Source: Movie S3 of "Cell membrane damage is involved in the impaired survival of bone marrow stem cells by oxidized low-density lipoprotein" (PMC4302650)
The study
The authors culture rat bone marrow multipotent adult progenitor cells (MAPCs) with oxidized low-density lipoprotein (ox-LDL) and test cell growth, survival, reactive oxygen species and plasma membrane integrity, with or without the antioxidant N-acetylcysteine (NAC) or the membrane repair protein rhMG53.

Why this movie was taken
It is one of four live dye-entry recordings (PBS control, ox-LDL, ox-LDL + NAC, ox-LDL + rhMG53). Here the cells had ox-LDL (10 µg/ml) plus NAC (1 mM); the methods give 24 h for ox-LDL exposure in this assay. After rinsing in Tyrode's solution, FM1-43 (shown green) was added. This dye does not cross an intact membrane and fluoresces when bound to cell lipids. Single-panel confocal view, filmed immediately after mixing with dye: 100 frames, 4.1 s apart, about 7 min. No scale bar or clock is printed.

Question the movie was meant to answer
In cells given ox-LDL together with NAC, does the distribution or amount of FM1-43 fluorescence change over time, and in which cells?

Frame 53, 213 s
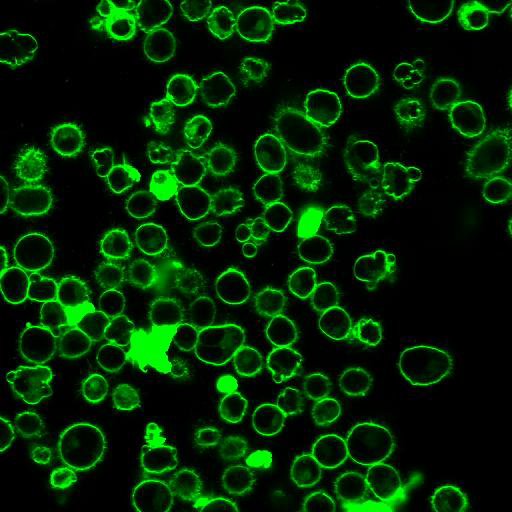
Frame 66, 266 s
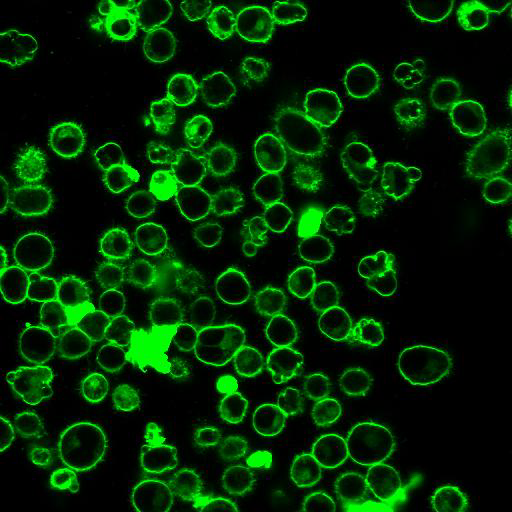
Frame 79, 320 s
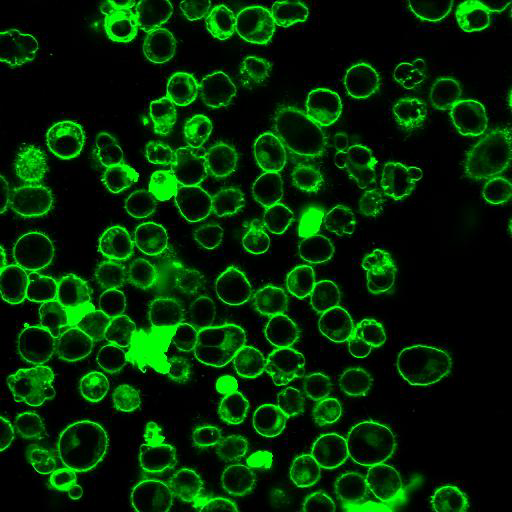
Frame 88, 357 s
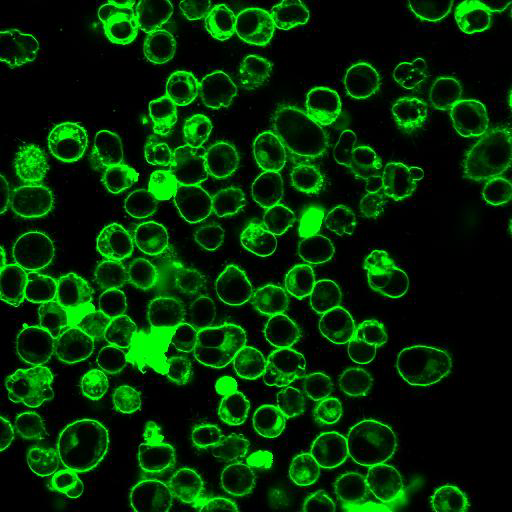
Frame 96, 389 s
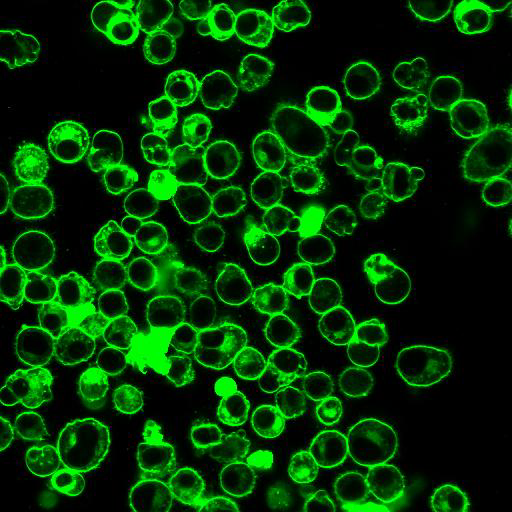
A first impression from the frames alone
Filling onset is delayed and staggered between cells, which suggests that barriers fail during the recording. Seen: the cell beside the large oval one has a dark interior for several minutes, then goes from a modest lower-side stain at about 320 s to near saturation by 369-389 s; other cells start at about 50 s, 100 s or 250 s. Recorded earlier: brightly stained area outside the starting bodies was flat until about 190 s, then rose roughly fourfold. Established: a hole present before dye addition should admit dye from the start. Inference: much of the signal may report new failure or a switch in uptake during imaging, on a membrane primed by ox-LDL, not damage standing at time zero. Light exposure of the dye could contribute, and NAC might not reach such membrane-local oxidation.

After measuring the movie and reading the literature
Dye filling speeds up late in some cells
In cells given oxidized LDL with NAC, dye starts building up gradually rather than after minutes of darkness, and 13 of 81 tracked cells fill faster after about 5 minutes, but a similar share of untreated cells also sped up, so this does not show that the cell barrier fails during filming.

The decisive tests of this idea, imaging after seven minutes in the dark, changing the laser dose, or adding dye later, cannot be run on these movies. Two tests that could be run came out against it. Late acceleration is as common in the PBS control (17/104 cells) as with ox-LDL plus NAC (13/81; p=1.0), and blebs are no commoner in accelerating cells (3/13) than in others (3/19; p=0.67).

FM1-43 marks lipid: intact cells show a bright outline, leaky ones stain inside. The reader's example cell does accelerate. Its lower cytoplasm brightens slowly from early on, reaching 75 grey at 230 s, then turns upward at 283 s from 0.30 to 1.76 grey per second. It was not dark until 320 s. A bleb appears next to it afterwards, but as counted above that does not generalise.

Of 81 tracked cells, 43 brighten clearly. Only one is best described as flat and then rising, and none as a straight line. The stated refutation, linear filling from time zero, is not met, and neither is a long flat delay. Median +30% crossing is 45 s. How early uptake truly starts is less certain than I first wrote: 68% of non-filling cells also rise in the first minute, and interior follows rim brightness. After rim correction, 21/43 filling and 5/38 non-filling cells keep an early rise.

What does differ by treatment is strong filling: 19/81 with NAC, 18/58 with ox-LDL, 7/104 in PBS and 4/116 with rhMG53. Bright area grows 3.9-, 5.7-, 1.3- and 1.2-fold. That is the paper's own conclusion. Each condition has one movie, so these counts compare fields rather than experiments.

The cause remains untested. Focus or rim spill explains many weak traces, since rim and interior move together in all four movies. Endocytosis, light damage on a primed membrane, membrane scrambling and failed repair all remain possible for the strongest cells. rhMG53 cells show no late accelerators (0/116), which fits repair but also fits simply less dye.

The source paper's Fig. 4C already plots the steepening mean for ox-LDL and NAC, with a short flat start in the NAC mean, which somewhat favours the reader's delay at population level. Only the per-cell breakdown is extra. Their later paper repeats the NAC result. Patchy FM1-43 filling of some cells, with blebbing and an unstained nucleus, is described in histone-treated endothelium.

Verdict: uneven filling and a late speed-up in some cells are seen; minutes-long delay is mostly a visibility effect; barrier failure during recording is possible but not shown.

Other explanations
1. New failure or failed repair during imaging, in a subset. For: 1.76 vs 0.30 grey/s in the example; 0/116 accelerators with rhMG53; 7/81 steep accelerators vs 4/104 in PBS. Against: p=1.0 overall and 0.22 steep vs PBS; no bleb link (p=0.67). 35%.
2. Focus or cell height and rim spill. For: interior-rim correlation 0.52-0.73 in all four movies; NAC accelerators' rims brighten late; PBS interiors rise; ox-LDL field mean steps from 27.7 to 31.6 between frames 36 and 41. Against: saturated cytoplasm with a dark nucleus in the example; rise >60 in 19/81 vs 7/104. Main cause of many weak traces (50%), not of the strongest (10%).
3. Endocytosis or trafficking of membrane dye. For: spots and perinuclear patches, nucleus dark. Against: diffuse saturation in some cells. 25%; no test available.
4. Photodynamic damage by dye plus scanning, on an ox-LDL-primed membrane. For: seven minutes of continuous scanning; some PBS cells also speed up. Against: strong filling rare in PBS (7/104), if laser settings were equal (not stated in the passages read). 20% contributor; untested.
5. Scrambling or membrane expansion increasing dye binding. For: FM4-64 binding rises with TMEM16F activation (PMC6345885). Against: there the dye stayed on the surface and washed off. 10%; untested.

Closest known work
Nearest opened: PMC4302650 itself: same movies, mean curve steepening with ox-LDL and with NAC; what is left as new is only the per-cell breakdown.
PMC6933383 (opened): same group, same assay with ox-LDL, NAC, rhMG53; NAC does not change entry; no single-cell onset in the passages read.
PMC12338662 (opened, a check, preprint): FM1-43 filling of a subset of endothelial cells after histones, starting at hot spots, nucleus unstained, blebbing; different cell, agent and time scale (40-60 min).
PMC6345885 (opened): FM4-64 binding rises reversibly with TMEM16F activation; mechanism lead only.
PMC13628624 (opened): delayed single-cell onset of propidium entry in bacteria under photodynamic treatment; same analysis idea, different system.
PMC4942495 (not opened; search listing): dye entry after laser wounding.

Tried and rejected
First tracker drifted up to 24 px toward dark places; replaced by template tracking with overlay. Camera drift: <=0.3 px in NAC, up to 1.5 px in rhMG53. Black clipping: mild (16% zero interior pixels at frame 1). Global gain jump: no mean-trace jump above 2 grey, but the ox-LDL field mean steps between frames 36 and 41.
Claims dropped after checking: (a) 'early leak in 95% of filling cells', because 68% of non-filling cells also pass and only 21/43 survive rim correction; (b) late acceleration as an ox-LDL effect in NAC, p=1.0 vs PBS; (c) bleb link, 3/13 vs 3/19. The bleb score was one observer's from an unlabelled, shuffled sheet, but I had already seen some accelerators, so it was not fully blind. Bright interior by f100 was scored in 8/13 accelerators and 4/19 others, which partly restates the selection. No FM1-43 phototoxicity test in this assay was found.

